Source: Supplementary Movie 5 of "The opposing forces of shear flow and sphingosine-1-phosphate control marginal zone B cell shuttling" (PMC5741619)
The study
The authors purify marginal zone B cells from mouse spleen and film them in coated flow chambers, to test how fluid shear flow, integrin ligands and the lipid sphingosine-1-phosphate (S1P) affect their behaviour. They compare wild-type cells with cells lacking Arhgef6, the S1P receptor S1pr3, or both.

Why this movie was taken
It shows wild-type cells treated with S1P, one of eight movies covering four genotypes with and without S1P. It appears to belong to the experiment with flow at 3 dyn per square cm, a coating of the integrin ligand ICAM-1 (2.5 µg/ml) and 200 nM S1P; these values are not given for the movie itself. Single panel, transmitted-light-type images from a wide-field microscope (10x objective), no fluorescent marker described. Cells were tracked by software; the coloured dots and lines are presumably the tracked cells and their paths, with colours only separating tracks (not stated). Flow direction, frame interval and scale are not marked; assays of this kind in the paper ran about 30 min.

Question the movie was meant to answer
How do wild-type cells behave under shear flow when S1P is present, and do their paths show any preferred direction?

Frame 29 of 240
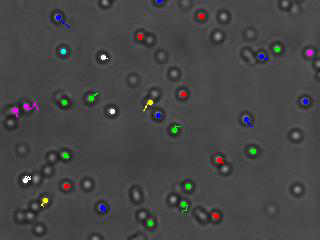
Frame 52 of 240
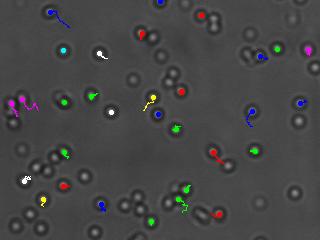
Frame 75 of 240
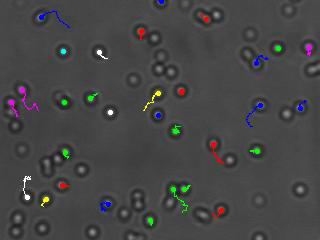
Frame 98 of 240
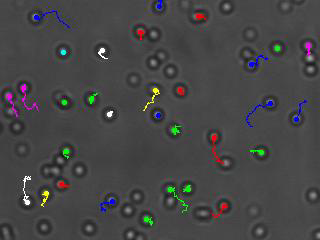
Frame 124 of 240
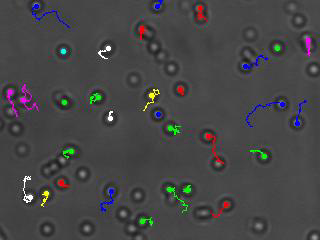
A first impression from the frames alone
A fast, straight downstream run may be a slip followed by recapture rather than crawling. Seen: the cell wiggles in place until about frame 55, lies roughly one diameter lower at frame 62 with almost no sideways shift, then slows and stays confined for the rest of the movie. Earlier notes called this active crawling. Inference: the speed, straightness, presumed downstream direction and abrupt stop also fit partial loss of LFA-1 bonds, a short drag-driven slide and renewed grip. That would make it a survivable version of the detachments seen later.

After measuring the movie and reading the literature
Straight downstream dash looks like ordinary crawling
One spleen B cell makes a quick straight move with the flow, but other cells in the same movie make similarly quick, straight moves against and across the flow, so nothing measured marks it as a cell that lost its grip and caught hold again.

A marginal zone B cell near the left edge of the S1P-treated wild-type movie does what the first reader saw. After staying within a few pixels it travels 15 px straight down between frames 54 and 63, with about 1 px of sideways shift. The image moves with the dot and its neighbours stay put. Flow comes from the top in every movie, so the run is downstream. The stop is gradual, and the cell later drifts another dozen pixels down.

Whether flow dragged a cell that had partly lost its grip cannot be settled here, because neither contact area nor active LFA-1 is visible. What can be asked is whether downstream runs are special. Among runs of at least 9 px in nine frames, 12 went up, 11 down, 10 left and 10 right; this cell ranks third of 43. Downward and upward runs did not differ in size (p=0.48; mean difference 0.32 px, interval -0.87 to 1.48) or straightness (p=0.88), and seven other settings agree on size. By eye, 11 of 11 downward and about 8 of 12 upward runs are clear.

One measurement points the other way. Single-frame steps of at least 3 px were down 11 times and up 3 times (p=0.057), and several of the downward ones are clear isolated cells. Untreated wild-type cells show the reverse, 3 and 9, so large steps may simply follow heading, but a push from the flow remains possible. Nor was a leading edge seen along the path.

What differs between movies is how often runs point downstream: up/down 19/1 in untreated wild type and 12/11 with S1P (p=0.002, counting runs in one field each, not mice). Arhgef6 mutants shift similarly, 19/8 to 30/38; S1P-treated S1pr3 mutants stay at 6/0. This restates the paper's result run by run: S1P lowers the migration index, leaves detachment unchanged and raises static adhesion to ICAM-1. Downstream tracks are also plotted without S1P. The paper proposes passive propulsion for VCAM-1 or high flow, and washout for cells with impaired adhesion.

The best reading, inferred, is ordinary crawling that happened to point downstream (about 75%). Crawling helped by flow is about 15%, and slip with recapture about 10%. The nearest T-cell work treats attached downstream movement as a known state. Interference reflection imaging at sub-second intervals would separate these.

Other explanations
1. Partial bond loss, slide and recapture: about 10%. For: motion along the flow, pause before, slowing after, no elongation along the path. Against: 9-frame runs are no faster or straighter downstream than upstream, and the move is spread over 9 frames. A fully released cell at 3 dyn/cm2 would move at about mm/s near the wall (inference from fluid mechanics); a bond-limited slide is not excluded by that.
2. Crawling with flow adding to downstream steps: about 15%. For: 11 versus 3 large single steps. Against: no whole-run difference (interval -0.87 to 1.48 px), and the same step excess is reversed in untreated WT, as expected if steps simply follow heading. Not resolved.
3. Neighbour push or pull: unlikely; the cell meets no neighbour while running and nears others only at the end.
4. Tracker swap or stage drift: excluded for this cell.

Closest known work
Nearest: PMC5741619 (source, opened): same cells and movie; S1P weakens upstream migration and downstream tracks are plotted, as whole-track measures. Left over is only the run-by-run count, which restates it.
PMC6527389 (opened at passages): T cells on ICAM-1 mostly go upstream, some first downstream; different cell, no S1P, no slip analysis.
PMC8058417 (opened at passages): attached upstream or downstream states from polarised LFA-1/VLA-4 adhesion; other lymphocytes.
PMC10651737 (review, opened at passages): upstream migration, including marginal zone B cells; no run-and-recapture in the passages read.

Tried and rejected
Ring-only tracking lost the focal cell; rings plus the authors' dots follow it f1-f240. Search for one-frame slips of 6-60 px: the test separates tracks at the right place in 24 of 24 injected 12-px downward slips; real end/start pairs were 1 downward in main, 2 down and 1 right in untreated WT, 2 of 6 down in Movie 6, not checked by eye, so single events of this kind are rare, not ruled out. A 9-frame slide like this one is not covered by that control. Of 15 interior track losses in main, 2 moved >=8 px down beforehand; one of these (f111) is probably a linking break, since its marked cell persists, and losses were not otherwise checked, so the link with later detachments is untested. Absolute speed not given: scale and interval are unmarked. Movie 6 has many large moves in all directions, probably partly linking errors.

